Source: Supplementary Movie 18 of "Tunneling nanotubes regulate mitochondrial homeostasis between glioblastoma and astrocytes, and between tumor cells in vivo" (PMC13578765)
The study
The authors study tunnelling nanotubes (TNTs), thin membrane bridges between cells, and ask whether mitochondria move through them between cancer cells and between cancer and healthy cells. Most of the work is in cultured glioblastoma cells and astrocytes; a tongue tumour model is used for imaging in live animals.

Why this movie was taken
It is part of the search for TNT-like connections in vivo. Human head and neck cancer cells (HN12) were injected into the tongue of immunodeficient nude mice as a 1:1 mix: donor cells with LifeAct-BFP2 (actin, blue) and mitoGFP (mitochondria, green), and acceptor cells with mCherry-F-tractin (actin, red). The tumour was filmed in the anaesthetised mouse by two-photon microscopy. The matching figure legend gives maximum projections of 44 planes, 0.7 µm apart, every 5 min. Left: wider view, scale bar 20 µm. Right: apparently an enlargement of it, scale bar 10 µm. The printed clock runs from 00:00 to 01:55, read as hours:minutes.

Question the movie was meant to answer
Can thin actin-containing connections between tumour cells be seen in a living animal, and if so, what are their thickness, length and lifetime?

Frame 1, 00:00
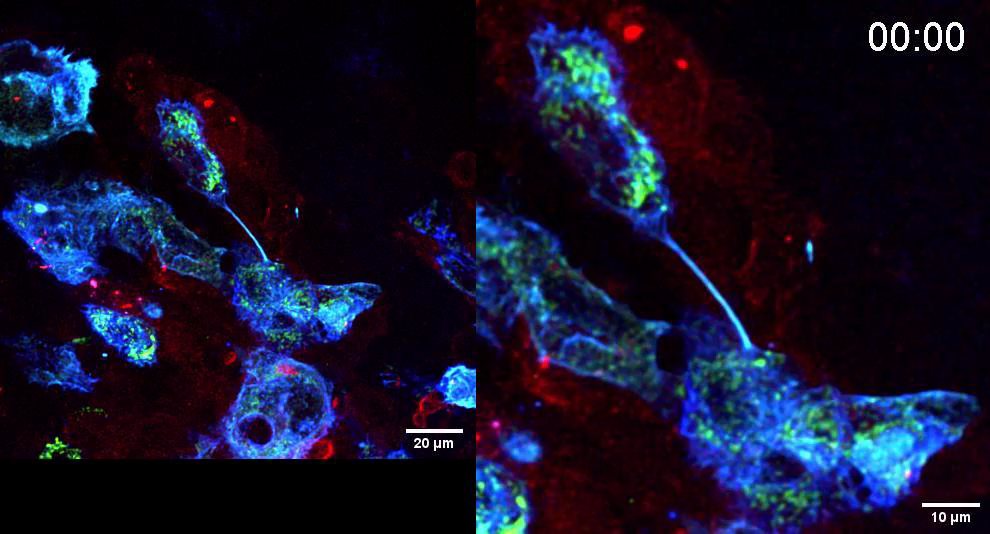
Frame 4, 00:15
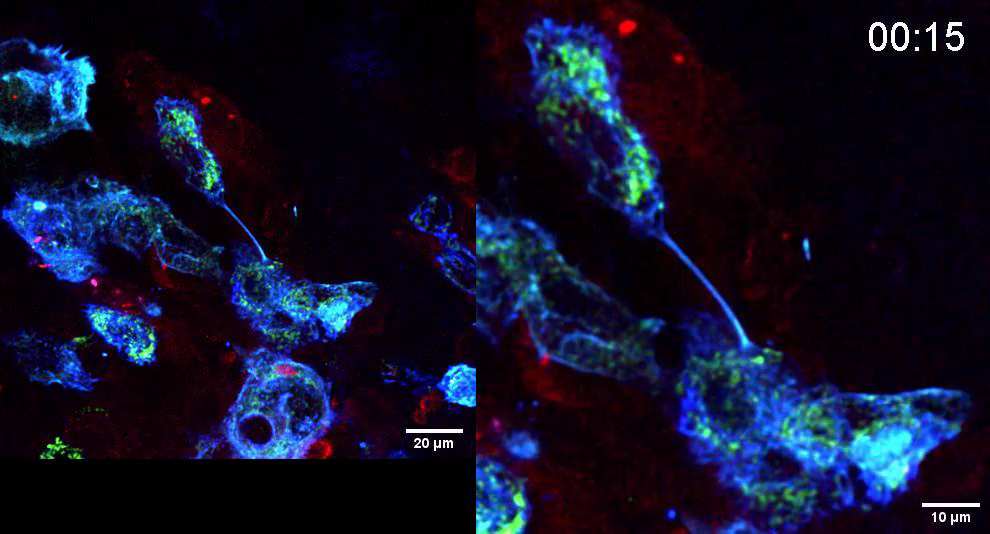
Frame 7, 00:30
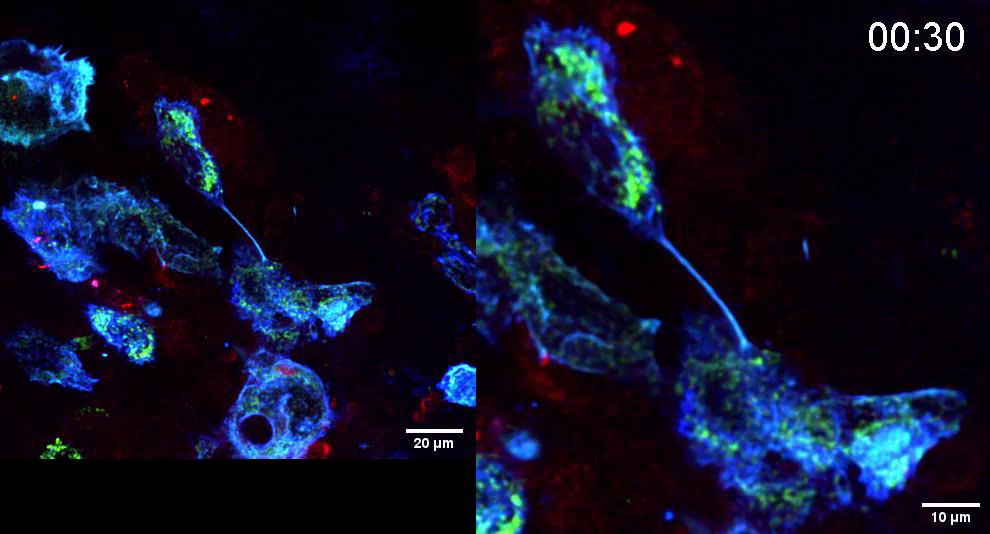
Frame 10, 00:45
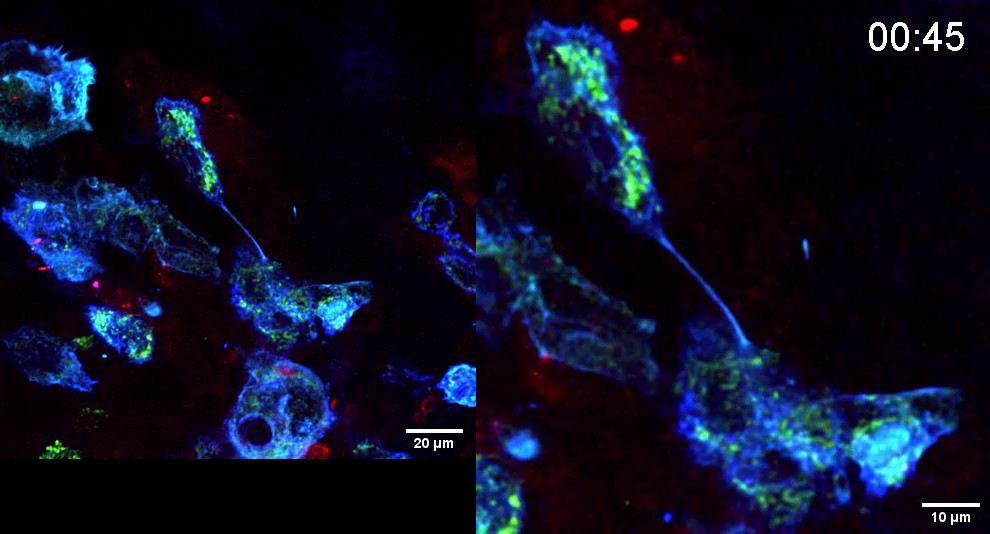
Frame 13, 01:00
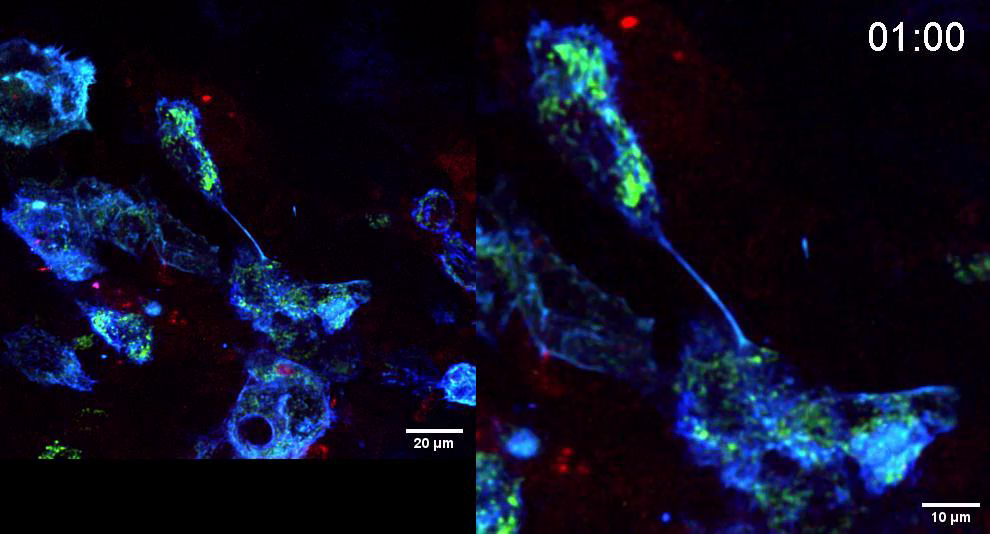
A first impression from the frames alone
A thin LifeAct-positive donor-donor link persists in living tissue for at least 110 minutes. The frames show a straight to slightly bowed, actin-labelled process about 1 µm wide in appearance and about 24 µm long in projection. It keeps the same two ends from the first frame to 01:50. Neither its formation nor its loss is captured, so the lifetime is a minimum. Filopodia usually turn over within minutes, so this persistence suggests an anchored and supported structure. A long-lived retraction fibre or a division remnant remains possible.

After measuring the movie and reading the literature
A thin tumour-cell bridge lasting nearly two hours
In a living mouse tongue tumour, one thin actin-channel thread spans two labelled tumour-cell bodies for at least 110 minutes; the authors already report and plot this, and whether the thread is open, truly joined in depth, or left from a cell division is untested.

First, what could not be tested. The movie is a coloured maximum projection, so contact in depth, an open interior, a division origin and a collagen-only control are all out of reach. The claim here is limited to one link in one movie.

That link is real on screen. A tapered donor cell and a nearby donor cluster are spanned by a thin actin-channel thread in 23 of 24 frames, 00:00 to 01:50. It measures about 1 µm wide as displayed (0.97 and 1.12 µm by two methods) and about 23 µm long. It is continuous in 22 of 23 frames, with a faint stretch in frame 22 that is filled again in frame 23. The separation of its two ends stays within about 1 µm, and it widens at the cluster end in 19 of 23 frames and at the donor end in 23 of 23. The last frame is loss of the imaged plane, since cells dim or vanish as well.

Two measurements cut against the easy reading. At matched brightness the thread is less green than the typical donor cell pixel in 18 of 18 measurable frames and than the cluster in 16 of 18, though always above the cells' lowest tenth. That is what few mitochondria would give, but a collagen contribution cannot be fully dismissed, because collagen signal goes to the blue detector. Second, a short spike with a free end on another cell also persists for all 23 frames. One spike is not a survey, but it shows that long life alone does not prove an anchored bridge. The first reader's interpretation is therefore partly supported: persistence is seen, support and anchoring are inferred.

A cellular actin process is the best reading, at about 85%. Within it, a nanotube-like link, a tether left as cells parted and a division remnant remain open. Both ends share a label, so the authors' two-colour argument does not rule out division here, and hours-long division bridges exist in zebrafish.

Of four other movies opened, two show shorter-lived or newly formed thin links and none repeats 110 minutes.

The source paper already reports this link: Fig. 6B and Movie 18, 'persistent', 805 nm, 25-27 µm, about 2 h. The figure image itself was not available, so the plot was known only from its legend. What is left is a caveat: the lifetime is a lower bound, and persistence alone does not discriminate in this field.

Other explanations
Matrix fibre (7%): Methods send collagen SHG (740 nm) to the blue 410-460 nm detector, and the legend uses 750 nm for actin. For: the link is bluer than cell medians. Against: it still carries green (G/B 0.30-0.38, above the cells' 10th percentile of 0.14-0.20), dims 51%, and ends at both cells with wider feet. A collagen-only control was not available for this field.

Division remnant (15%): both ends carry the same label, so the authors' two-colour argument does not cover this link. Against, weakly: no persistent central bulge is obvious in the kymograph, though it was not quantified. Hours-long division bridges up to 1 µm wide are known in zebrafish.

Retraction tether (20%): fits the tapered cell and taut link; against, separation did not grow in 110 min. Formation was not filmed.

Overlap in depth (8%): not excluded by a projection; weakly against, the widened cluster end in 19 of 23 frames.

Tumour microtube: not excluded by the authors either.

Artefact as the cause of the link: not supported, since it persists through 23 frames with constant ends; focus loss does explain frame 24.

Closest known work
Nearest: PMC13578765, the source paper (opened): same link and claim, measured and plotted. Left as new: nothing about the link itself; only the caveats that the lifetime is a lower bound and that a free spike in the same field lasts as long.
PMC7226329 (opened): review; TNTs minutes to hours, glioma tumour microtubes in mice days to weeks, nanotubes in mouse cornea. Same kind of structure, other tissues and thicker tubes.
PMC3102083 (opened): zebrafish bridges up to 1 µm wide lasting hours in vivo, made by division; similar width and persistence, different origin and tissue.
PMC13250102 (opened): pericyte nanotubes in living mouse retina by two-photon; not tumour.
PMC8851476 (search result only): pericyte nanotubes in living mouse retina.

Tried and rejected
Stretching or straightening: separation changes by under 1 µm and bow by about 0.3 µm, too small to claim. Selective dissolution: width steady, dimming inside the range of other cells. Break at 01:55: plane lost. Travelling mitochondrion: none obvious in the green kymograph, by eye. Acceptor label in the link: R/B about 0.2, as in donor actin pixels. Arc length: ends fixed by construction, rejected. 'Same colour as the cells': tested at matched brightness, withdrawn as too strong. Fibre filter count over the whole field: picks up cell edges as well, uninformative.

